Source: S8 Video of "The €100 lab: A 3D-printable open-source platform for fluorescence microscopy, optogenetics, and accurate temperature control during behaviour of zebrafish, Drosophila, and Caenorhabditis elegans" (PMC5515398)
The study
The authors built FlyPi, a low-cost microscope and behaviour rig made from 3D-printed parts, a Raspberry Pi colour camera, an Arduino and LEDs, and tried it out on small model animals.

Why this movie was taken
It is the optogenetics trial in zebrafish. A single larva, 3 days postfertilisation, expresses the light-gated channel ChR2 (tagged with mCherry) broadly in neurons, in a nacre-/- background. It lies in a drop of E3 medium on a microscope slide above the inverted camera. This is an ordinary colour view, with no fluorescence readout. A ring of 12 LEDs about 2 cm above the animal gives blue light (about 460 nm, about 4.9 mW per square cm) in pulses of differing length; the light reaches the camera, so changes in image colour or brightness can mark the stimulus. Single panel. Recorded at 42 Hz; the movie's playback rate is not stated. No clock or scale bar is visible in the first and last frames.

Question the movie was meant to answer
Does the larva's behaviour change when the blue light is on, and if so, which body parts are involved and does pulse length matter?

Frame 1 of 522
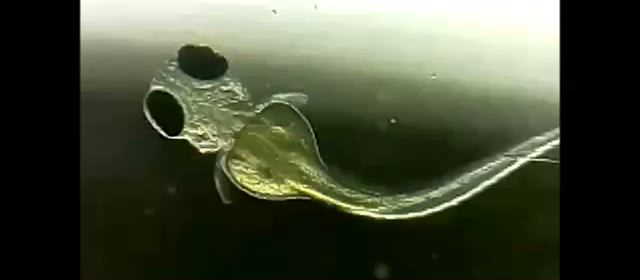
The larva is a nervous system wired to a few readable muscles, and at this moment it appears to be between movements. Spinal motor neurons drive the myotomes that bend the trunk and tail, while motor neurons near the hindbrain-spinal cord junction drive the paired pectoral fins. Normally, sensory input and brainstem commands recruit these circuits in patterned bouts, with left-right inhibition keeping swimming alternating. Here, ChR2 should bypass that selection: blue light opens the cation channel and depolarises sensory neurons, interneurons and motor neurons together, so which body parts respond, and for how long, is the question. The larva can also see the light, so a visual response is an alternative to keep open.

The nacre mutation removes skin melanophores, leaving head and trunk translucent to the stimulus, while the eyes keep their dark retinal pigment epithelium. A large yolk still feeds the animal, as expected at 3 days.

No blue illumination is evident, so this is probably the unstimulated baseline. Both fins are visible beside the yolk, one lying back along the flank and the other angled out slightly, and their crisp outlines argue against fast beating. The trunk holds a smooth curve; one frame cannot say whether muscle tone or confinement in the drop causes it.

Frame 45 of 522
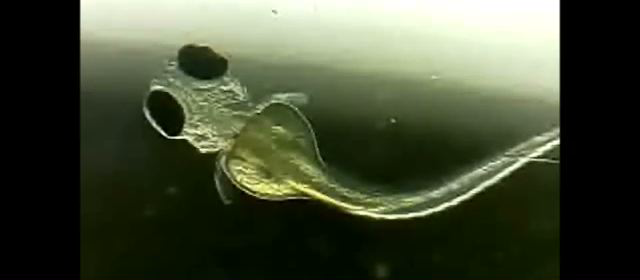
The larva stays still: its motor circuits produce no visible bout over this interval, about one second if the movie frames match the 42 Hz recording. Both pectoral fins hold the same angle against the yolk, the eyes do not turn, and the trunk keeps its curve without a bend passing along it.

There is still no sign of the blue stimulus, so most ChR2 is probably closed. Whatever blue the ordinary viewing light contains is evidently not enough to drive the fin or trunk muscles to a visible movement. Stillness is also what is known of larvae this young, which rest for long stretches between brief, sparse bouts.

The unchanging trunk curve makes an active swimming bend unlikely. It fits a passive posture set by the drop, though steady muscle tone remains possible. This quiet stretch gives a baseline, but a short one, so a single later movement could still be spontaneous; repeated movement locked to the light would be stronger evidence.

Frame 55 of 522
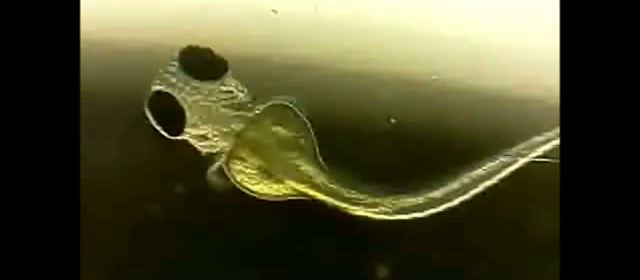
The first blue pulse moves the pectoral fins while the trunk stays nearly still. The light comes on with both fins in their resting pose; about four movie frames later (roughly 0.1 s if 42 Hz applies) one fin swings out while the other lies close to the yolk, and then they switch. This hints that left-right alternation survives, although so few samples cannot establish a rhythm.

ChR2 opens within milliseconds, so the delay leaves time for depolarised neurons to spike, recruit fin motor circuits and contract the muscle. Such a short latency favours ChR2 over vision, but without a non-expressing control a visual response remains possible. The trunk keeps its curve, so the myotomes are not driven into an obvious bend; fin circuits may have a lower threshold, or the drop may resist the tail.

The light has now gone off, yet the fins remain displaced and one is blurred, so activity probably outlasts the pulse briefly.

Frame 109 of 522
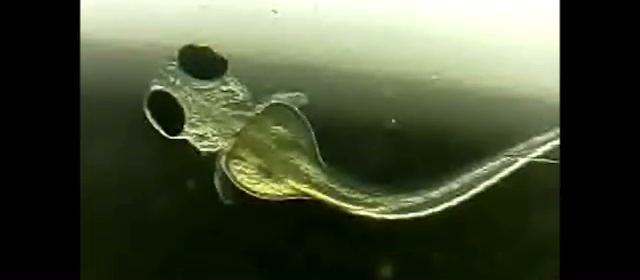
The fin circuits keep beating after the first pulse and then fall silent. Left-right alternation is now clear: the flank fin swings out about every three movie frames while its partner lies against the yolk, and between those strokes the partner swings out while the flank fin folds. The exchanges continue for about 0.3 s after the light has gone (if 42 Hz applies), making a bout of about five cycles. The apparent rate is about 13 Hz, but larval fins are known to beat at about 30 Hz (PMC4097112), and a 42 Hz recording would fold a beat near 29 Hz down to this value, so the true rate cannot be read here.

ChR2 is known to close within tens of milliseconds in the dark, so lingering channel current is unlikely to drive these strokes. More probably, hindbrain and spinal interneurons sustain the rhythm until their excitation decays, although a visually triggered bout could also outlast the light.

The trunk keeps its curve. Fin-only alternating bouts are known in larvae but uncommon; they become more frequent in low oxygen, where they are thought to stir water over the skin (PMC4097112). The light has therefore probably engaged an existing motor programme. Both fins are back at rest within about 0.3 s of the last strokes, the flank fin last, and quiet follows for most of a second.

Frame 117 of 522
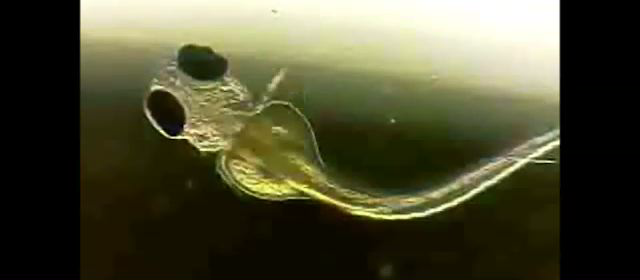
The second blue pulse recruits the pectoral fins again, after a pause. Both stay at rest through all six lit movie frames (roughly 0.14 s if 42 Hz applies). Then, in the first dark frame, the fin that had lain back along the flank swings out and forward, while its partner folds from its angled pose against the yolk. The eyes and trunk curve do not change.

A second response at a similar delay, six movie frames against four, makes a spontaneous bout less likely. The opposite fin movements suggest that the left-right circuit still shapes the output: equal, direct drive of all fin motor neurons should move both fins the same way. The delay is also long for direct motor drive, so interneurons probably have to build up activity first. That softens my earlier claim that latency favours ChR2, because a visual route remains plausible. Here, movement at light-off could even be an off response, though the first pulse's fins moved while it was still lit.

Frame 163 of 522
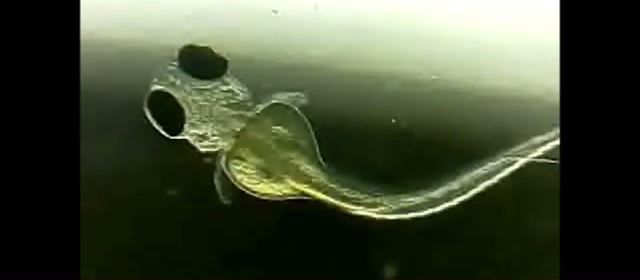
The fin circuits run a full alternating bout after the second pulse, all of it in the dark, and then fall silent. The flank fin swings out about every three movie frames, and its partner swings out in between, through about five cycles lasting roughly 0.3 s (if 42 Hz applies). The lingering tint is probably the camera's colour balance recovering, not blue light. The repeat of the first bout's pattern shows that left-right alternation survives broad ChR2 drive, as expected if both pulses trigger the same fin rhythm generator.

The two fins do not settle together. The partner is back at its resting angle by frame 132, when the other still hugs the yolk; that fin returns by frame 140. Its adductor muscle probably relaxes last, letting the elastic fin base restore the pose.

Activity again outlasts the light by far longer than ChR2 current should last, so a self-sustaining interneuron network remains likely, though a visual bout could do the same. The eyes and trunk stay still, and quiet persists for over half a second.

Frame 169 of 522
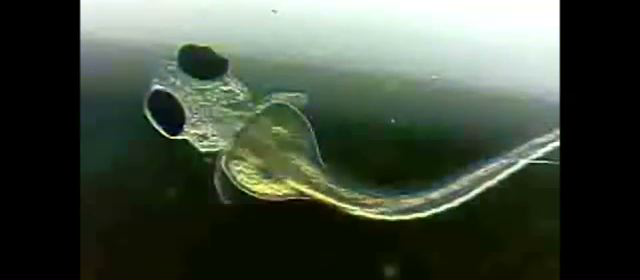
The third blue pulse is shorter, about three movie frames (roughly 0.07 s if 42 Hz applies), and the larva has not clearly responded by one frame after it ends. Both pectoral fins hold their resting pose throughout, one back along the flank and the other slightly out, while the eyes and trunk keep their positions.

This is not yet a failed response. Only about four frames have passed since light onset, around the delay at which the fins moved for the first two pulses. ChR2 channels have probably opened and closed again, but interneurons may still be building the drive that fin motor neurons need. A visual pathway could be equally slow.

The timing weakens the idea that light-off triggered the second response: there the fins moved as the light ended, whereas here it ends earlier and they stay still. Movement in the next few frames would suggest a delay set by light onset; continued stillness would suggest this pulse was too brief.

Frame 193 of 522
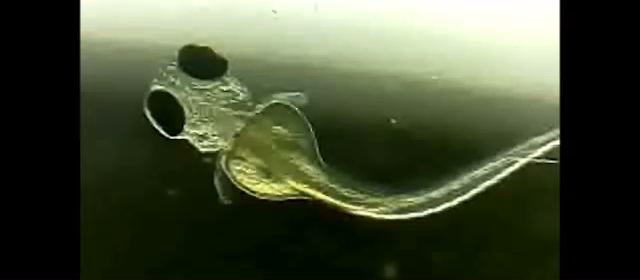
The third blue pulse fails to recruit the fin circuits. Both pectoral fins hold their resting angles for about 0.6 s after the light ends (at 42 Hz), well past the delay at which the first two pulses moved them, and the eyes and trunk curve do not change. A bout like the earlier ones, which lasted a few tenths of a second, should have been visible.

So neither light onset nor light-off is sufficient by itself. The simplest reading is a threshold in time: this pulse lasted half as long as the first two, three movie frames against six, and was shorter than the four to six frames those bouts took to start. ChR2 current probably ended before interneurons had summed enough excitation to start the fin rhythm. An all-or-none network, rather than directly driven motor neurons, would fail this way.

One failure does not prove that pulse length matters. ChR2 is known to desensitise and recover over seconds, and the circuit itself may be fatigued or habituated. Vision also integrates light, so that route stays open. A longer pulse that restores movement would favour the duration explanation.

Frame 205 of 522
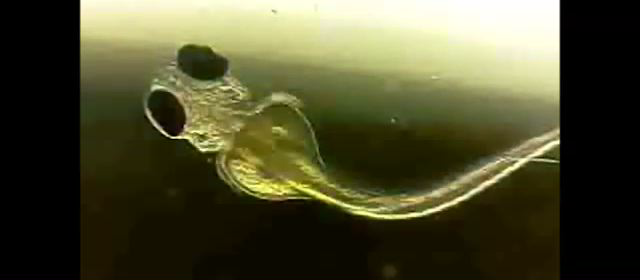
The fourth blue pulse recruits the fin circuits again, and this time the bout opens with both fins folding inward together. The larva holds its resting pose through the first seven of eight lit movie frames (0.17 s if 42 Hz applies). In the last lit frame the fin along the flank has folded onto the yolk while its partner, blurred, folds in; one frame later, with the light off, both are tucked. The eyes and trunk curve stay put.

The recovery after a longer pulse supports a minimum duration and makes lasting fatigue or habituation a poor explanation for the third pulse's failure, though variability remains possible. Because the fins start to move while the light is still on, this response does not need light-off as its trigger.

The opening tuck lasts only a frame or two. Adductor motor neurons on both sides were probably driven together at the start, directly by ChR2 or by shared premotor input. Larvae commonly move both fins together as a bout begins, though usually outward, before they fall into alternation (PMC4097112), so the tuck need not mean that left-right inhibition has failed. Alternation may still follow.

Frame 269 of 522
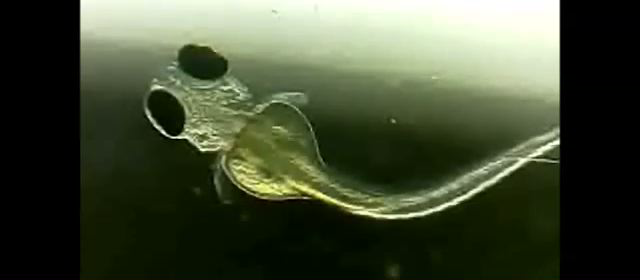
The fin circuits move from the shared tuck into left-right alternation, then fall silent. One movie frame after the tuck the flank fin swings out while its partner lies on the yolk; the partner then swings out as the flank fin folds, and they trade places twice more, for about 0.2 s after the light (if 42 Hz applies). The joint adduction was therefore only the opening of the same alternating programme seen after the first two pulses.

The partner returns to its resting angle first and the flank fin a few frames later, as after the earlier bouts, probably because adductor drive or muscle tension lasts longer on that side. Quiet follows for about a second, with eyes and trunk still.

The slightly longer pulse did not produce longer activity: this bout lasted about 0.3 s, like the earlier two. That fits a self-limiting network that light triggers rather than continuously drives, although a visually triggered bout would also end by itself. The renewed quiet argues against lasting excitation building up across pulses.

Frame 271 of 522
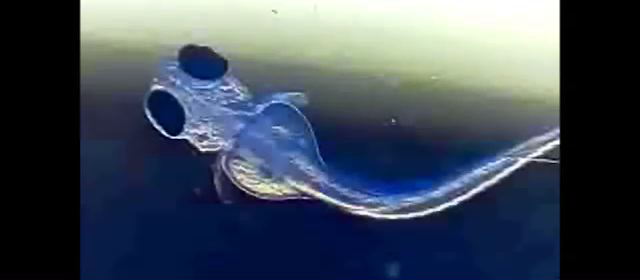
The fifth blue pulse has just reached the larva, and its motor circuits have not yet answered. The light appears within a single movie frame, after about a second of quiet, and both pectoral fins keep their resting angles, one back along the flank and the other slightly out. The eyes and trunk curve are also unchanged.

ChR2 is known to open within milliseconds, so neurons across the translucent head and trunk are probably already depolarising. One frame lasts at most about 24 ms if 42 Hz applies, and the light may have come on partway through it, so this stillness cannot rule out direct motor neuron drive. It is expected if interneurons must first build up excitation, or if the retina starts the response.

The pulse's length will matter: so far the fins have needed four, six and seven movie frames to move, so a longer pulse gives the network time to reach threshold while still lit.

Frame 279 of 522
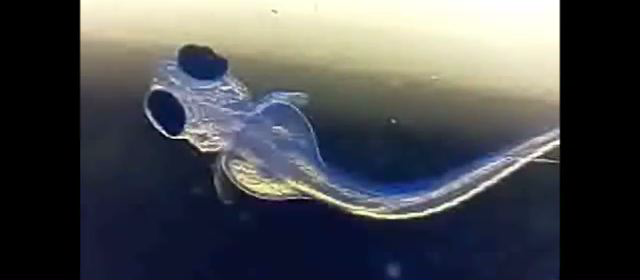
The fifth blue pulse is still on, and the fin circuits have not produced a visible movement. The larva has now been lit for nine movie frames (roughly 0.2 s if 42 Hz applies), yet both pectoral fins hold their resting angles, and the eyes and trunk curve are unchanged. The fading cast is most likely the camera rebalancing its colour under steady light.

This pulse has already outlasted the delays at which the first, second and fourth pulses moved the fins, about four, six and seven frames, so latency is not fixed from light onset. ChR2 has probably depolarised many neurons throughout, so the stillness also argues against strong direct drive of fin motor neurons. More likely, premotor interneurons or a visual pathway take a variable, perhaps lengthening, time to reach threshold.

A late bout remains possible. If the fins stay still, pulse length alone would not explain success or failure, because the shorter second pulse worked; ChR2 desensitisation or circuit adaptation would then return as explanations.

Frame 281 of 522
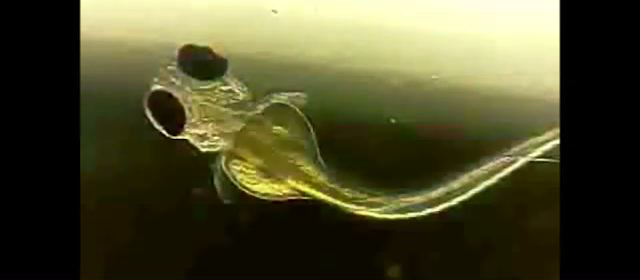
The fin circuits are still silent as the fifth pulse ends. Both pectoral fins, the eyes and the trunk curve stay in their resting pose over these two movie frames (about 0.05 s if 42 Hz applies). The stimulus goes off between frames 279 and 280; the warmer cast now is most likely the camera's colour balance, not new light.

The exposure therefore lasted nine frames (roughly 0.2 s), longer than the delays of all three successful responses, which further weakens the idea of strong direct drive to fin motor neurons. ChR2 is known to close within tens of milliseconds, so its current has probably largely decayed by now. Any bout from here would need activity already building in interneurons, a visual signal or a response to light-off. The second pulse moved the fins in its first dark frame, so stillness in the next few frames would count against an off response too.

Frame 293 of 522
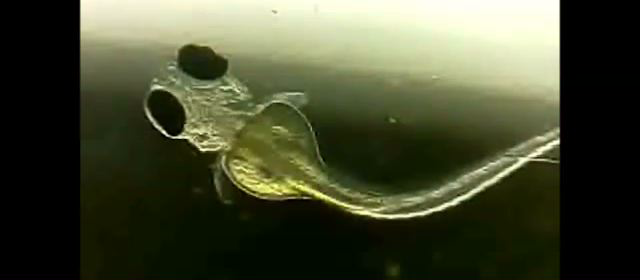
The fin circuits let the fifth pulse pass without a bout. Both pectoral fins hold their resting angles for about another 0.3 s (if 42 Hz applies), beyond the time by which the first, second and fourth pulses had moved them, while the eyes and trunk curve stay unchanged.

This weakens my duration-threshold reading of the third pulse: the fifth was at least as long as the second, which worked, so length cannot be the only factor. Light-off after a longer exposure is not sufficient either.

More probably, the network's excitability varies from pulse to pulse, so the same ChR2 drive, or a visual signal, sometimes falls short of starting a bout. ChR2 desensitisation may contribute, but it does not easily explain why the fourth pulse worked after a shorter gap. Both failures followed a successful bout, as an after-bout refractory state might produce, yet the second pulse succeeded after the first. With five trials, chance remains possible.

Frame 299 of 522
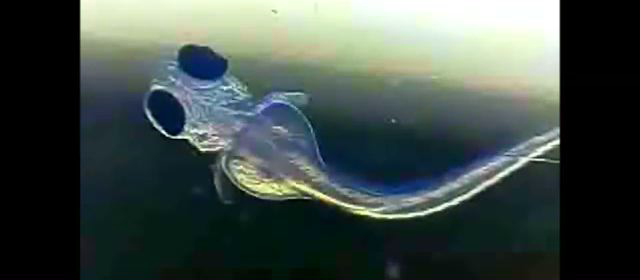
The sixth blue pulse has reached the larva, and its fin circuits have not yet answered. The light returns after 14 dark movie frames (roughly 0.3 s if 42 Hz applies) and has been on for six so far. Both pectoral fins keep their resting angles, and the eyes and trunk curve do not change. The cast is weaker in the latest frame but still tints the yolk and nearer eye, so this is probably the camera rebalancing its colour under steady light rather than light-off.

The first pulse had moved the fins by this delay, while the second and fourth took six and seven frames, so a bout may still follow. The short gap is informative: excitation left over from the silent fifth pulse has not visibly sped up a response. ChR2's peak current is known to need seconds to recover in the dark, with reported time constants of roughly 3-20 s for ChR1 and ChR2 variants (PMC2944835), so this pulse probably drives neurons somewhat less at its onset. Low excitability in the premotor network, or an adapted visual pathway, would look the same.

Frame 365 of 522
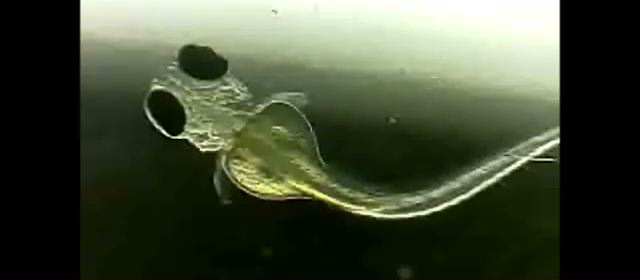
The sixth pulse recruits the fin circuits after the silent fifth, and the fins now beat during the light. The flank fin first swings out 11 movie frames after light onset (about 0.26 s if 42 Hz applies), later than in any earlier response, and its partner swings out two to three frames later. They then alternate for about 0.5 s, clearly longer than the earlier bouts, and stop within about 0.1 s of the light going off. The light lasted 28 frames (0.67 s).

Movement well inside the light makes an off response unnecessary. The delay has grown with each success, from four frames to six, seven and now eleven, and the silent fifth pulse was shorter than this latest delay. Both facts fit a network that must sum weak ChR2 or visual drive to a threshold that rises with repetition, through ChR2 desensitisation, circuit depression or habituation. Pulse length would then matter because the light must last about as long as the delay.

The trunk does not beat. During the bout it shifts slightly toward the flank-fin side, by about a tenth of its width, and eases back over roughly a second after light-off. This is probably weak muscle tone, although fin strokes could also push the body in its drop. The fins settle by about frame 335, the flank fin last, and quiet follows.

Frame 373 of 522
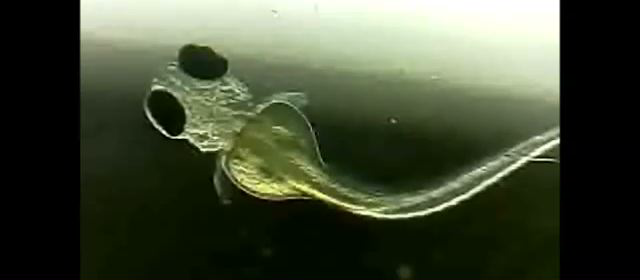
The larva's motor circuits remain at rest for another eight movie frames (about 0.2 s if 42 Hz applies), with no clear blue pulse. Both pectoral fins keep their resting angles, one back along the flank and the other slightly out. The eyes do not turn, and no bend passes along the trunk. A faint shift in tint midway is no larger than ordinary camera flicker, so I would not count it as a stimulus.

The fins have now been still for about a second since settling after the sixth pulse. Even that longest exposure has left no visible rebound bout or lasting fin tone, so any excitation built up in the premotor network has probably decayed, or sits below threshold. Stillness cannot show whether ChR2 or the circuit has fully recovered its sensitivity; the next pulse will test that from a quiet baseline.

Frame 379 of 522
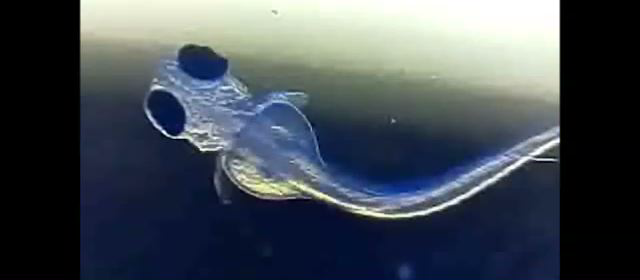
The seventh blue pulse is depolarising the larva's neurons, probably only weakly, and its fin circuits have not yet answered. The light appears within one movie frame and stays on for the next four (about 0.12 s in all if 42 Hz applies), yet both pectoral fins hold their resting angles and the eyes and trunk do not move. The first pulse had moved the fins by about this delay, so even a second of quiet has not restored that fast response.

The stated light, about 0.05 mW per square mm, is well below the roughly 1 mW per square mm known to half-activate ChR2, so probably only a small fraction of channels open. That would explain why premotor interneurons need time to sum excitation, and it makes desensitisation less important than I suggested earlier. In other larvae, ChR2-driven spikes in touch neurons trigger escape bends; none appears here. The retina, far more light-sensitive, remains a rival route.

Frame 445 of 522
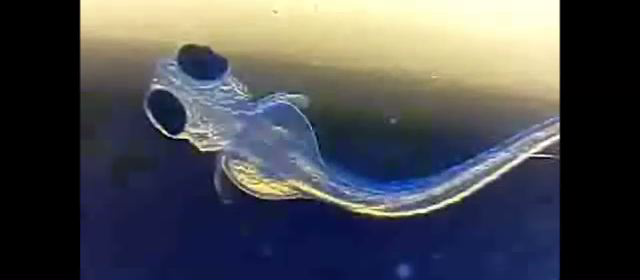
The seventh pulse stays on, and the fin circuits stay silent through 71 lit movie frames (about 1.7 s if 42 Hz applies). The cast weakens and later strengthens, but it never falls to the unlit level and no light-off shift appears, so this is one long exposure with the camera rebalancing its colour. Both pectoral fins remain at or very near their resting angles throughout, and no stroke interrupts them.

This silence under steady light is the strongest evidence so far that the drive is near threshold: the first pulse needed only about 0.1 s. ChR2 is known to fall from a peak to a smaller steady current, and premotor circuits or the visual pathway may have adapted over the previous pulses, so the network may be summing a weaker input for much longer.

The trunk is not quite passive. From about 0.2-0.3 s after onset its rear part creeps toward the flank-fin side, reaching roughly a sixth of its width by now, while the head scarcely moves. A similar, smaller shift accompanied the sixth pulse and relaxed after it, and the shorter pulses produced none so large. Weak, sustained myotome tone on one side is the likelier reading, because a slow creep is unlike a swimming stroke; drift in the drop cannot be excluded.

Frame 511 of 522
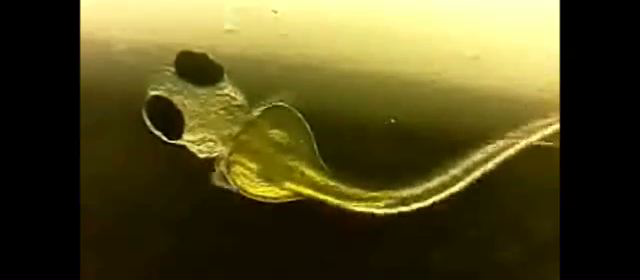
The long seventh pulse at last recruits the fins and then the trunk, turning a fin response into swimming. The fins begin 71 movie frames after light onset (about 1.7 s if 42 Hz applies), the flank fin leading, and alternate alone for about 0.2 s. The myotomes then join and bend the tail from side to side for about 1.3 s, until about five frames after the light goes off. The whole exposure lasted 131 frames, or 3.1 s.

Fins and trunk share one rhythm. When the tail swings toward the flank-fin side the partner fin reaches out and the flank fin folds; when it swings back they reverse. In slow-swimming larvae each fin likewise abducts as the tail bends to the opposite side (PMC3281131), so the light has evoked an ordinary coordinated gait rather than a convulsion or an escape. The apparent beat is about 7 Hz, but known larval rates near 30 Hz would be folded down by 42 Hz sampling, and the blur of the tail suggests that the true beat is faster.

Sustained ChR2 current, or visual drive, probably let excitation reach spinal axial circuits, which seem to have a higher threshold than the fin circuits. This supports a role for duration without separating the two routes. Since the tail could bend freely, confinement does not explain its earlier stillness, as I had allowed.

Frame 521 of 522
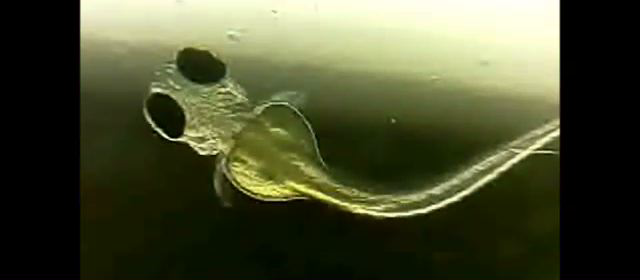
The larva's motor network shuts down after the long pulse. One last weak exchange passes between the fins over the first two or three movie frames; then both settle, the flank fin lifting off the yolk first and its partner unfolding over about five more frames (about 0.2 s in all if 42 Hz applies). That order reverses the earlier bouts, in which the flank fin returned last, so the lag is not a fixed property of one fin; it may depend on which fin was tucked when the rhythm stopped.

The rear trunk stops beating but still bends slightly toward the flank-fin side and is easing back as the movie ends, while the head rests a little away from its starting place. Even sustained drive therefore leaves no lasting rhythm once ChR2 has presumably closed.

Across seven pulses, the pectoral fins were the most readily recruited, the shortest pulse failed, and only the longest clearly recruited trunk beating. The delay to movement grew at each success, so a pulse that was long enough early on would not have been enough later. Blue light therefore very probably changes behaviour, and duration affects both whether a bout starts and how far it spreads. A non-expressing or blind larva would be needed to separate ChR2 from vision.

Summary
The larva turns neural excitation into movement through pectoral fin muscles and trunk myotomes. Blue light should open ChR2 across its neurons, but premotor circuits probably decide whether a bout starts and how it is patterned. Times assume 42 Hz.

The larva rested for about 1.1 s and then received seven pulses. The first two (0.14 s each, at about 1.1 and 2.6 s) and the fourth (0.19 s, at 4.7 s) each evoked about 0.3 s of left-right alternating fin strokes that outlasted the light; the fourth opened with a brief tuck of both fins. The third (0.07 s, at 3.9 s) and fifth (0.21 s, at 6.4 s) failed. The sixth (0.67 s, at 7.0 s) evoked about 0.5 s of fin alternation. The seventh stayed on for 3.1 s, from 8.9 s: nothing but a slow trunk creep for 1.7 s, then fin alternation, then about 1.3 s of fin and tail swimming that stopped within about 0.1 s of light-off. Fins settled by 12.4 s, the trunk still easing. Slow, lengthening onset suggests weak drive that interneurons must sum, although vision could contribute.

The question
The movie answers partly. Blue light very probably changes behaviour: every visible bout starts during a pulse or in the first dark frame after it, with rest between (frames 45, 163 and 365). Pectoral fins respond most readily, in five of seven pulses (from frames 52, 117, 204, 305 and 446). The trunk beats only in the longest pulse, from about frame 456; no separate eye movement was seen.

Pulse length matters in two ways. The shortest pulse failed, and the longest gave the longest bout and the only trunk swimming. It does not act alone: the fifth pulse failed although the shorter second worked. A rising latency can reconcile these, because the fifth pulse ended before the delay needed by the sixth. One larva, one long pulse and no non-expressing control leave ChR2 and vision unseparated.

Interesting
1. Delay from light onset to first fin stroke grew with every success: about 0.10, 0.14, 0.17, 0.26 and 1.7 s. This suggests a threshold that rises with repetition, through ChR2 desensitisation, synaptic depression or habituation. I am confident of the delays, not the cause. Test with identical long pulses at short and long intervals, recording ChR2 current and fin motor nerves, in sighted, eyeless and non-expressing larvae.

2. The fins alternate without the trunk in four bouts and for about 0.2 s before swimming. Fin-only bouts are known but uncommon, and increase in low oxygen (PMC4097112), so light may tap a respiratory fin programme with a lower threshold than axial swimming. Confidence is high for the movements, low for the cause. Test at controlled oxygen levels, lighting hindbrain and spinal cord separately. Recording well above 42 Hz is needed for true beat rates.

3. The trunk crept toward one side during the two longest pulses, before any tail beat in the seventh, and relaxed after the sixth. Weak tonic myotome drive is plausible; drift in the drop is the main rival. Confidence is moderate for the shift, low for the cause. Test with trunk muscle recordings, and with a paralysed larva under the same light.

